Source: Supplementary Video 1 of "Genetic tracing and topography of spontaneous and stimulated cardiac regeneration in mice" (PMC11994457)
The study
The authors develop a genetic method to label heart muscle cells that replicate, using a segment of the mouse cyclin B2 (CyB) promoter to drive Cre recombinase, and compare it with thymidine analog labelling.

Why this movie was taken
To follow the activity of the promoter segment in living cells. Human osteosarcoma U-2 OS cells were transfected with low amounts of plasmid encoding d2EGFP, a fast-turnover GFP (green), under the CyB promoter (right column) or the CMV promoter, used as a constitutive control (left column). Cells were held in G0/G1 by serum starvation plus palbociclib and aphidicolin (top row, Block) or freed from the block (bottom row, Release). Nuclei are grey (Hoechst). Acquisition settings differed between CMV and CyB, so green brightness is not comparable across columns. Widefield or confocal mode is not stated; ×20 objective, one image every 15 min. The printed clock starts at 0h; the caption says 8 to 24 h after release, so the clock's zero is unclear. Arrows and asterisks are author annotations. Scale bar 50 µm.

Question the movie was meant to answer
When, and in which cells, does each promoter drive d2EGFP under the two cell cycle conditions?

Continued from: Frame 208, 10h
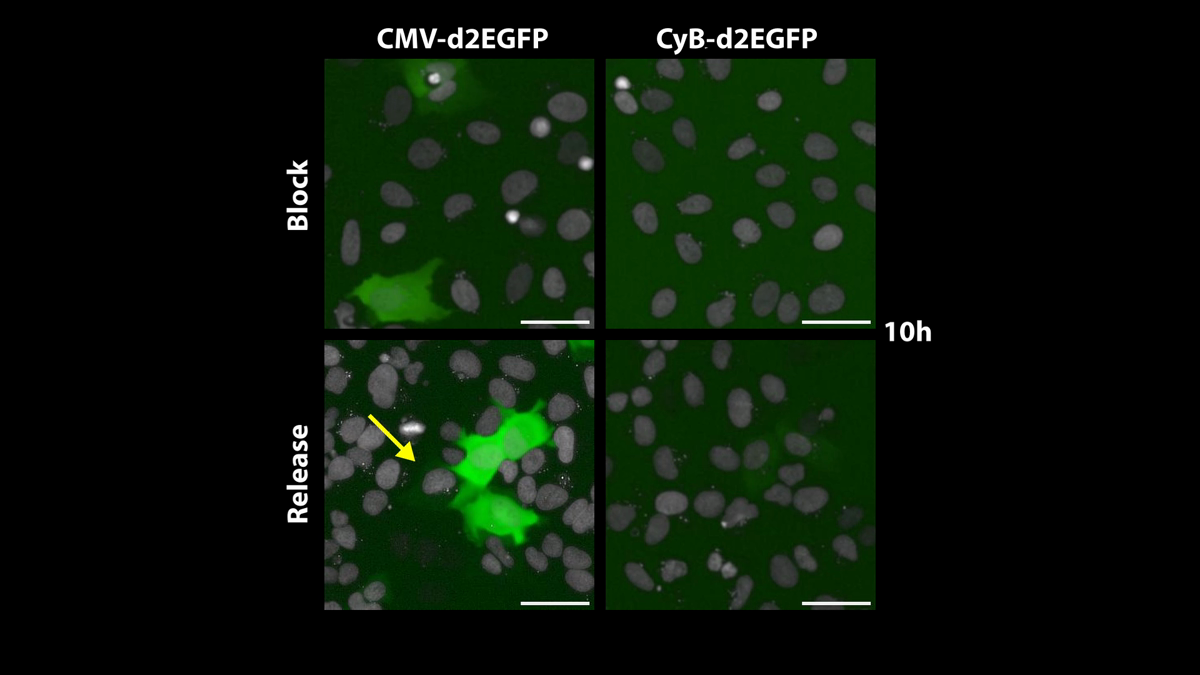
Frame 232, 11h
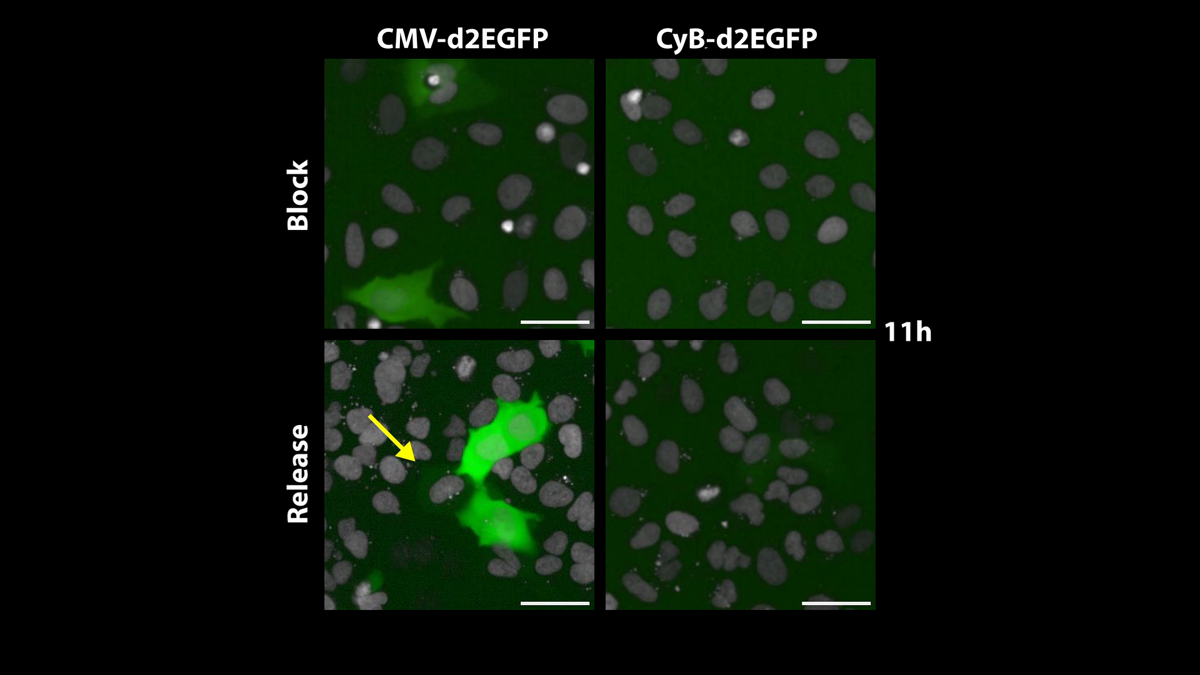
The released cells finish one mitosis and start others. In the CMV field, the metaphase plate near the arrow splits in anaphase, and both daughter nuclei have decondensed by 11h. A smooth nucleus above them then condenses into a ragged chromosome mass, as in prometaphase. In the CyB field, one cell completes division and another nucleus condenses, neither with visible d2EGFP, while the earlier daughters' haze lies almost at background. CMV output continues in interphase: the arrowed cell's haze now outlines a cell body more clearly, though it stays weak.

Low in the CMV field, a faintly positive cell's d2EGFP gathers into a compact patch beside newly bright chromatin. Mitotic rounding would explain both, but death or an overlying rounded cell could too.

In the blocked CyB culture, one interphase nucleus abruptly shrinks into a bright, clumped mass. Drug-induced apoptosis is likely; escape into mitosis is possible, and the next frames should separate them. It shows no d2EGFP, but may lack plasmid.

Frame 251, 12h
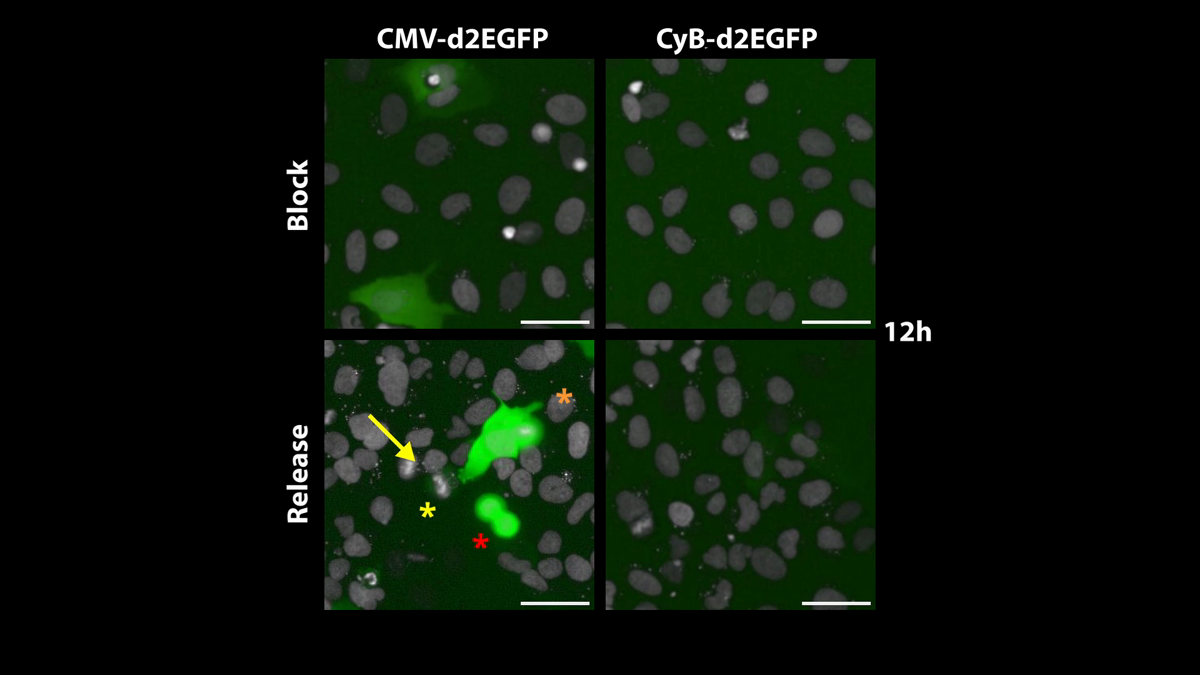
The CMV-positive cells now join the released wave of mitoses, after holding d2EGFP through many hours of interphase. The lower bright cell draws in its edges, rounds up, forms a metaphase plate, then enters anaphase and pinches into two equally bright daughters, all within about an hour. Rounding packs the reporter into a thicker cell, so its brightness does not indicate new transcription.

In the upper pair, one nucleus forms a plate while its partner stays in interphase. Nuclei sharing cytoplasm usually enter mitosis together, so these are probably two cells rather than the binucleate cell I first considered. The weak, arrowed cell has also condensed its chromatin by 12h, beside an unlabelled neighbour in mitosis.

The ragged nucleus above the pair and the condensed one in the CyB field each give two daughters, and another CyB-field cell now shows mitotic chromatin; these lack visible d2EGFP. In the blocked CyB culture, the clumped nucleus becomes more irregular without forming a plate, favouring apoptosis over escape.

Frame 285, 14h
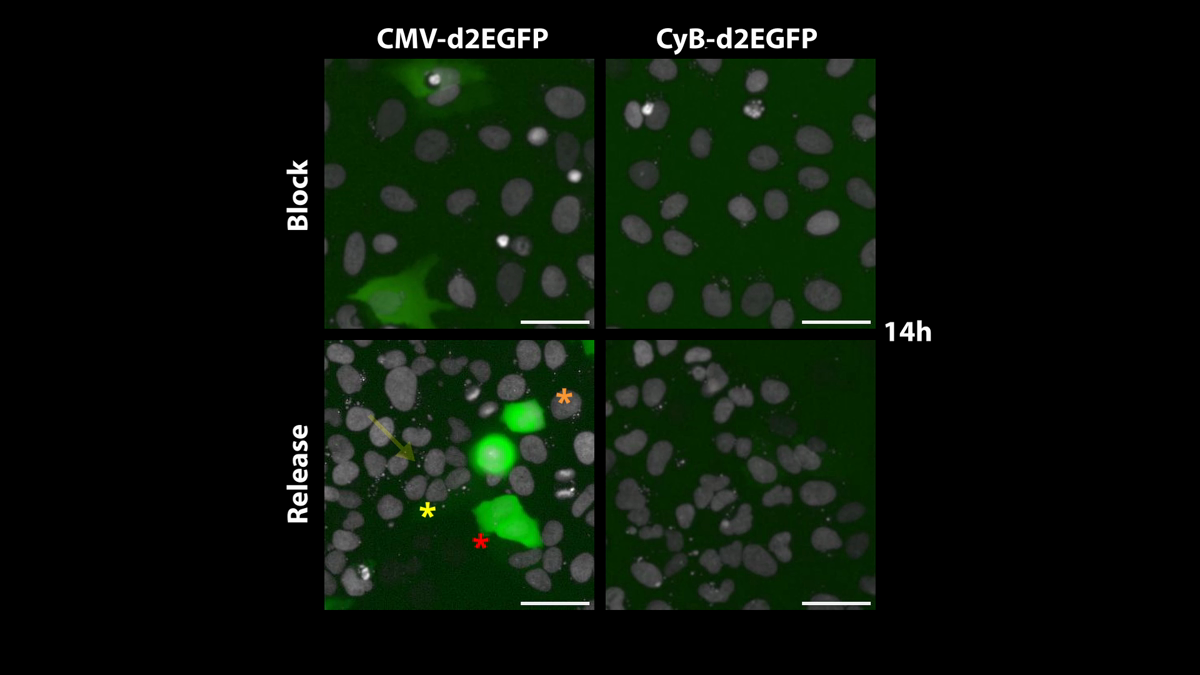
The CMV promoter's output carries through mitosis without visible loss. The two daughters of the lower CMV-bright cell respread into flat interphase cells and together hold about as much d2EGFP as their mother did in interphase. Inherited reporter supplies part of this, since only about two hours, roughly one nominal half-life, have passed; continued CMV transcription probably supplies the rest.

The upper pair separates completely, confirming two cells. The right one holds a metaphase plate for about an hour, longer than its neighbours, then leaves its rounded state and flattens without resolvable daughters, its chromatin decondensing into one small, irregular nucleus. Mitotic slippage would explain this, but division along the viewing axis remains possible because a blurred part of the cell briefly lies out of focus. As it flattens, the left one rounds up and condenses its chromatin. The weakly positive arrowed cell and its neighbour pass through anaphase into decondensed daughters, keeping only a faint haze.

Unlabelled cells continue dividing in both released fields, including a fresh anaphase at the CMV field's edge; none in the CyB field gains clear d2EGFP. In the blocked CyB culture, the clumped nucleus breaks into beads, strongly supporting apoptosis. The persistently fragmented chromatin low in the released CMV field likewise favours death over mitosis.

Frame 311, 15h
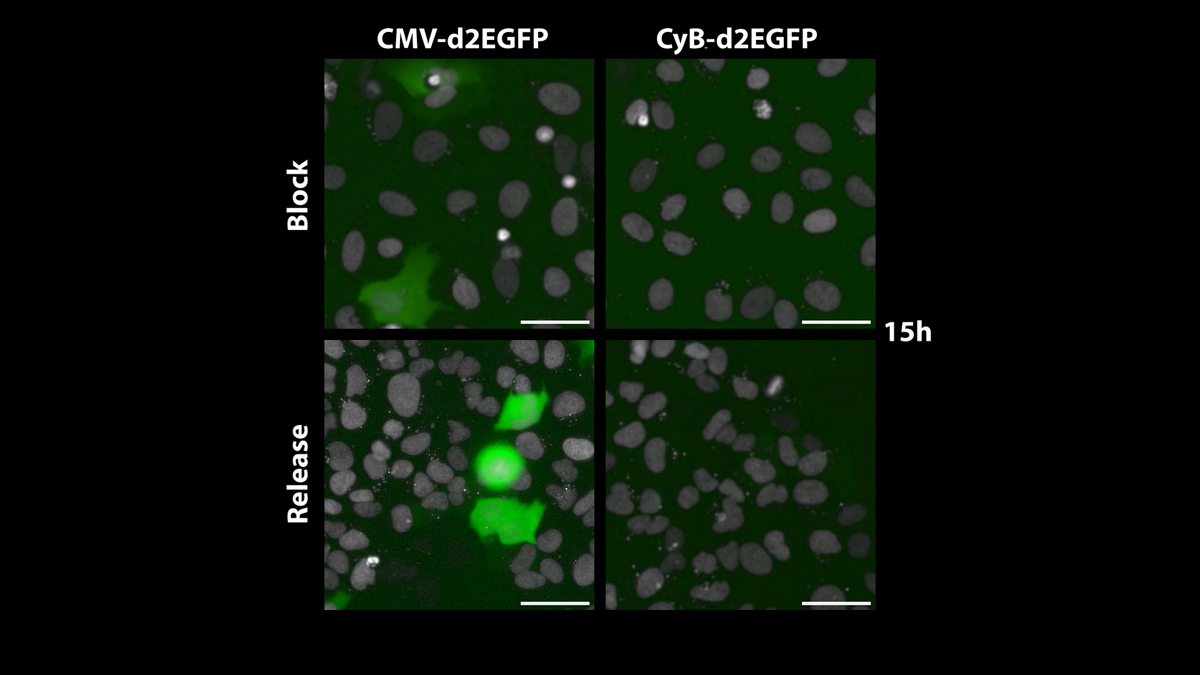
The rounded CMV-positive cell appears to be delayed in mitosis. It stays spherical around blurred, compact chromatin and has now been rounded for about two hours, while its unlabelled neighbours move through quickly: two nuclei condense, enter anaphase and give decondensing daughters within the same hour. A sustained spindle checkpoint would hold a cell this way, perhaps because of replication damage left by aphidicolin or stress from heavy expression; its out-of-focus chromatin hides the exact stage.

Its former partner has respread into an angular cell with new pointed protrusions and shows a single bent, lobed nucleus. This favours mitotic slippage over an unseen division: in RPE-1 cells, slippage leaves strongly deformed nuclei, unlike failed cytokinesis (PMC13672370). Two overlapping nuclei cannot be fully excluded.

The lower CMV daughters spread wider yet lose no measurable d2EGFP about three hours after division, which supports renewed CMV transcription in early G1. In the released CyB field, a fresh metaphase plate forms without visible d2EGFP.

Blocked cells show no mitosis. The long-bright CMV cell is now roughly 40% dimmer than at the start, while the later-starting one has levelled off, so CMV output in arrested cells drifts over hours. CyB stays dark, and the beaded apoptotic nucleus remains.

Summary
The CyB segment borrows cyclin B2's control: in other work, DREAM and RB-family proteins silence such promoters in G0/G1, then B-MYB and FOXM1 activate them toward mitosis (PMC4705690, PMC6868438). Unstable d2EGFP should therefore rise before division and decay afterwards. One released CyB cell did this, but the decay came late. A haze appeared between 1h and 2h, concentrated as the cell rounded up near 3h, and passed to two daughters at about 3.5h. Taken over both daughters, it stayed near the pre-mitotic level until about 7-8h, then fell almost to background by 10-11h.

Released cells reached anaphase from about 2.5h until nearly the end, and nuclei became more numerous, from about 34 to 47 in the CMV field and 23 to 37 in the CyB field. CMV kept d2EGFP bright through interphase, mitosis and early G1. One strongly positive cell divided near 12.75h and its daughters together lost no measurable signal; another was still rounded at the end. In the block, I saw no division. There CMV signal varied: one bright cell dimmed by roughly 40%, a faint one faded by about 5h, and another switched on from about 4.5h and levelled off near 12h. CyB stayed dark, and one nucleus fragmented from about 12h.

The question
The movie answers partly. CMV drives d2EGFP in blocked and released interphase cells and across division, so it needs no cell cycle progression, although its output in arrested cells is not constant. CyB signal appears only after release, in one cell in the hour or two before mitosis. This fits activity in late S/G2, but phase was not marked. The reporter's loss in G1 is real but delayed, so the movie does not show promoter shutoff at mitotic exit. Rounding, respreading and a falling background also alter apparent brightness. Many dividing cells lacked signal, probably because they lacked plasmid. Without a transfection marker, dark blocked cells cannot prove repression; one positive cell cannot show how reliable the promoter is.

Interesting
First, the CyB daughters kept their reporter for about four hours after anaphase. The plateau is measured in one weak cell; its cause is a guess. With a d2EGFP half-life of two hours, or 3.4 hours as measured in T cells (PMC9731428), lasting mRNA or early-G1 promoter activity is likely, but slower degradation would also do. A cycloheximide chase and MS2 imaging of nascent transcripts would separate these.

Second, one CMV-bright cell stayed rounded for two hours while neighbours divided, and its former partner, after an hour-long metaphase, respread with one bent, lobed nucleus. Aphidicolin damage or expression stress might cause checkpoint delay and slippage. Rounding is clear; the mechanism is a guess. Longer, z-resolved imaging with H2B and tubulin markers, plus an MPS1 inhibitor, would test it.

Third, released cells divided over about 13 hours. Probably they left different arrest points, some in G0/G1 and some in early S, although late divisions could include second cycles. FUCCI or PCNA imaging with lineage tracking would separate these.

Fourth, a nucleus in the blocked CyB field condensed near 12h and was beaded soon after. Apoptosis is likely, but one cell cannot implicate the drugs. A live caspase-3/7 reporter, with γH2AX staining and each treatment given alone, would show whether replication stress or serum loss kills cells.

